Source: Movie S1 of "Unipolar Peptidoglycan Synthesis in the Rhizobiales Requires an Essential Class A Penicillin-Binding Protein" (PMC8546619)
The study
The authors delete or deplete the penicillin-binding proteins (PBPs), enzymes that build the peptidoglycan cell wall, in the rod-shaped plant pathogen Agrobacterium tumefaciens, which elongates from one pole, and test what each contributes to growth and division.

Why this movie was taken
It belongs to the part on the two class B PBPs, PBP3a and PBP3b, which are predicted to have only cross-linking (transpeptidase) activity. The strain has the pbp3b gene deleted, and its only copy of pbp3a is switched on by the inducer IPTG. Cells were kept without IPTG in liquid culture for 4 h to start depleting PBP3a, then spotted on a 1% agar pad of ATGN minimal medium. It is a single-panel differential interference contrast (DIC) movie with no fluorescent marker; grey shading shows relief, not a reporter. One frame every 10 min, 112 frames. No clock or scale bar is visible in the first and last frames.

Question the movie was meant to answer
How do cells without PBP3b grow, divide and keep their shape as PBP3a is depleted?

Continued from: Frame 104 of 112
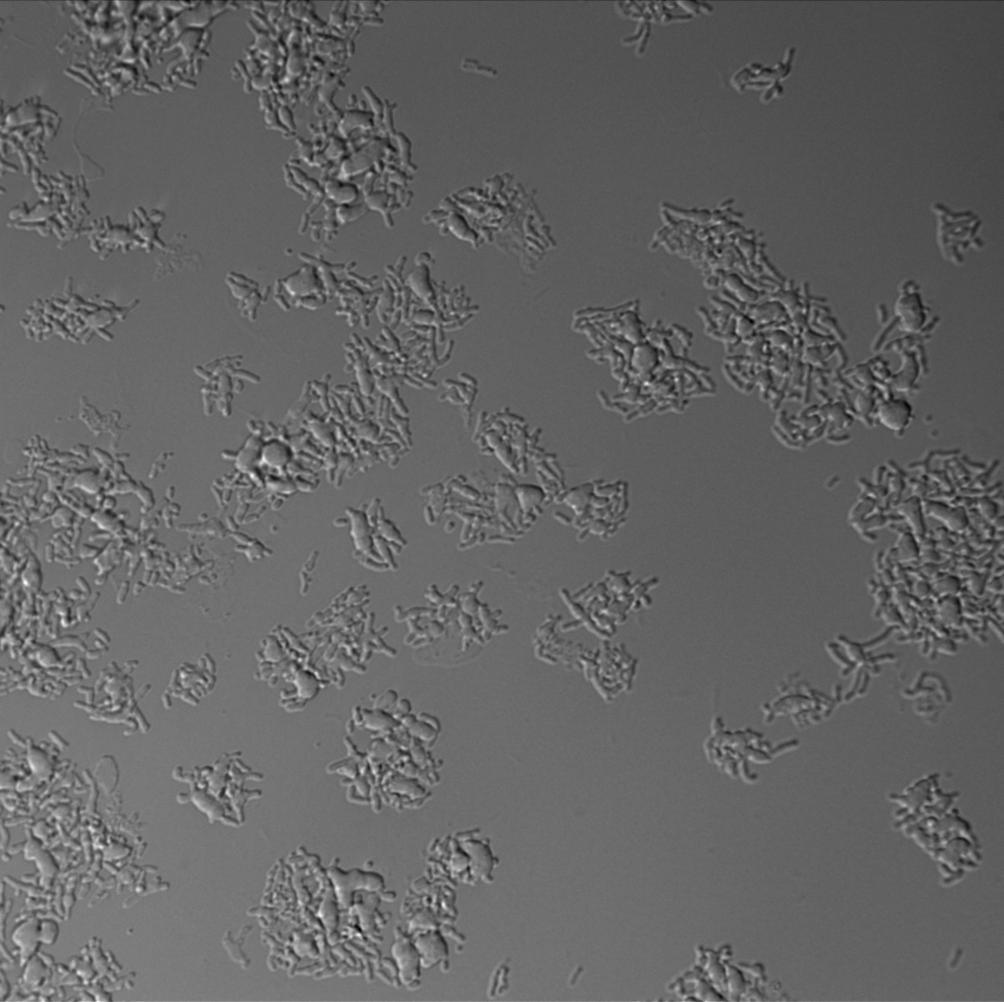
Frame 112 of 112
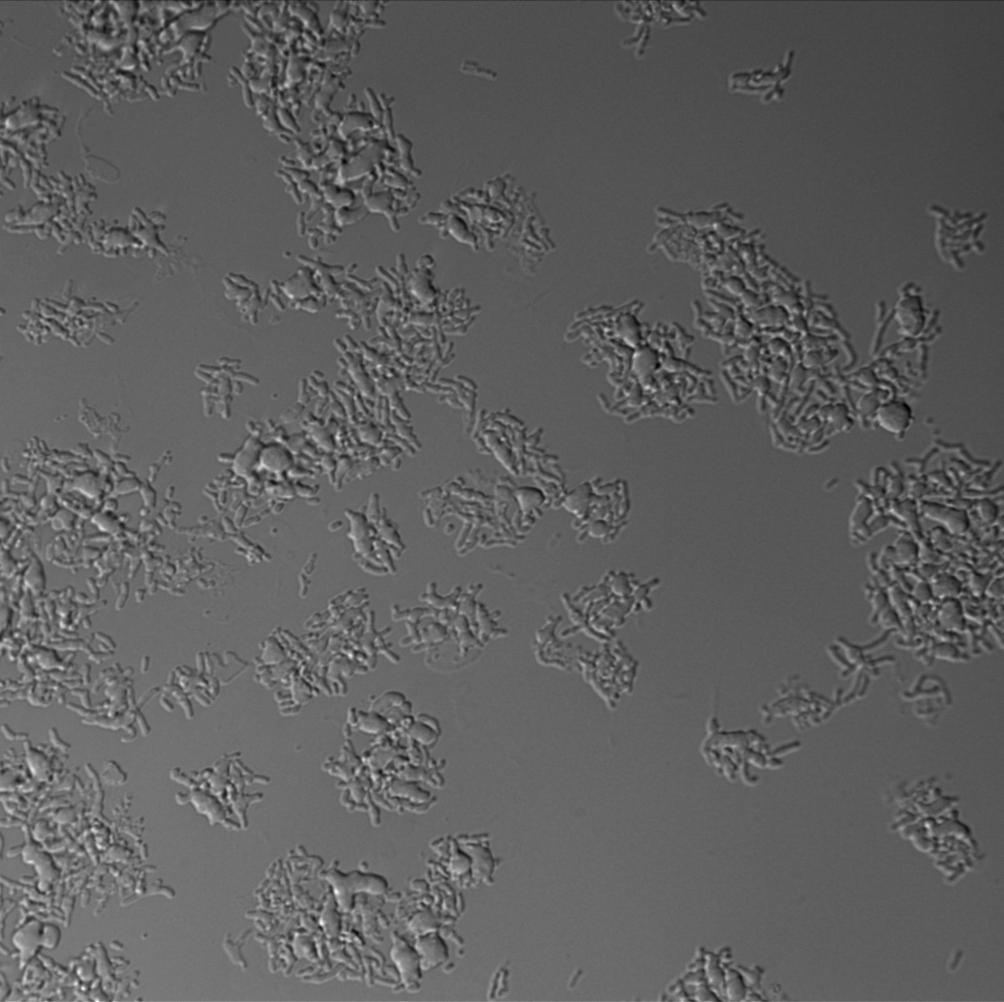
Cells that still hold turgor keep adding wall, but over these 80 minutes more of them burst. In the colony left of the compact cluster below centre, a large bulb stays full for about 40 minutes, then collapses within about 10, again a sudden breach after slow swelling. In the lower-right colony, a bulb at the rim collapses in the same 10 minutes, and a broad body in the upper-right cluster had already flattened at the start of the interval. A swollen cell at upper left fades more slowly, over about 30 minutes. The isolated bulbous cell near the upper right still keeps its relief and its arms, so a wall can stay swollen for many hours without failing.

Thin-walled round bodies swell on the upper rim of the compact cluster, probably envelope escaping weak wall. The loop above the lower-left colony shrinks to a small patch, while the upper-left thread persists and curls.

Meanwhile the small curled cell at lower left splays its arms, and neighbouring clusters left of centre join. With PBP3b absent and PBP3a depleted, the movie therefore shows continued growth, but with faulty division, branching, bulging and eventually lysis; the underlying cross-linking defect is inferred, not imaged.

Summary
A. tumefaciens normally elongates from one pole, then shifts wall synthesis to midcell, where PBP3-type transpeptidases probably cross-link the septum. Here PBP3b is absent and PBP3a is running out. At frame 1, 4 h into depletion, smooth rods already lie among cells with midcell bulges or short branches. Over the first 5 h (to frame 29), blocked division sites become growth sites: side arms of about rod width lengthen and give crosses and Y-shapes, while the two halves of the original rod hardly lengthen; some pairs still seem to separate. From about 2 h on, junctions swell into bulbs, probably as turgor stretches under-cross-linked wall, and swollen bodies can sprout new stubs. Growth continues and clusters merge: the area covered by cells rises about sevenfold, doubling in about 4.4 h at first and about 10 h at the end, with ghosts still counted. Probable lysis starts with isolated cells at 5.3 h (frame 33, one half of a rod) and 8.2 h (frame 50), becomes frequent from 13.5 h (frame 82) and spreads to 18.5 h (frame 112). Many cells collapse within 10 min; others fade over half an hour to an hour. Survivors keep growing beside ghosts and thin-edged envelope loops.

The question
Cells without PBP3b keep growing as PBP3a is depleted, but progressively fail to divide and to hold rod shape: they branch (mostly frames 1 to 29), bulge at the junctions (clearest in frames 25 to 76) and lyse (a few cells from frame 33, many from frame 82). Free arms stay near rod width, so the defect centres on the division site. In the same paper's movie of wild type under faropenem, cells instead swell at one end, the growth pole according to its legend. Loss of FtsA or FtsW in this species likewise returns growth to midcell, builds ectopic poles and ends in lysis [PMC8416486], so failure of septal wall synthesis is a good explanation. The movie answers the descriptive question clearly, but the mechanism only partly. It has no PBP3a-replete or PBP3b-containing control, so it cannot apportion the roles of the two proteins. Branching predates frame 1, PBP3a is not measured, and DIC shows neither septum closure nor cross-linking. Late lysis and slowing could also reflect crowding or ageing on the pad.

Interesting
First, a few short, smooth rods stay unchanged from frame 1 to frame 112, neither bulging nor lysing. Damage may require active wall synthesis, or these cells may be dead or dormant. The observation is firm, the reason uncertain. Viability dyes, a fluorescent D-amino acid and IPTG add-back would separate these options.

Second, the arms that lengthen are the ones born at the blocked division site; in the three crosses followed, the original rod halves barely grow, although the wall at junctions can balloon. Failed division sites may thus take over pole identity from the old growth pole, and polar and midcell synthesis may rely on different transpeptidases. I am fairly confident of the geometry, less of the mechanism. Pulse-labelling with fluorescent D-amino acids, alongside FtsZ and polar markers, would test it.

Third, thin-edged loops appear in the same 10-minute step in which neighbouring cells lose relief (frames 97 and 100), and one later vanishes abruptly (frame 104), while some ghosts keep a branched outline. Membrane may escape through local wall breaches, leaving the sacculus largely intact. This is tentative; membrane dye, cytoplasmic GFP and an osmoprotectant, with cryo-electron tomography of ghosts, would test it.

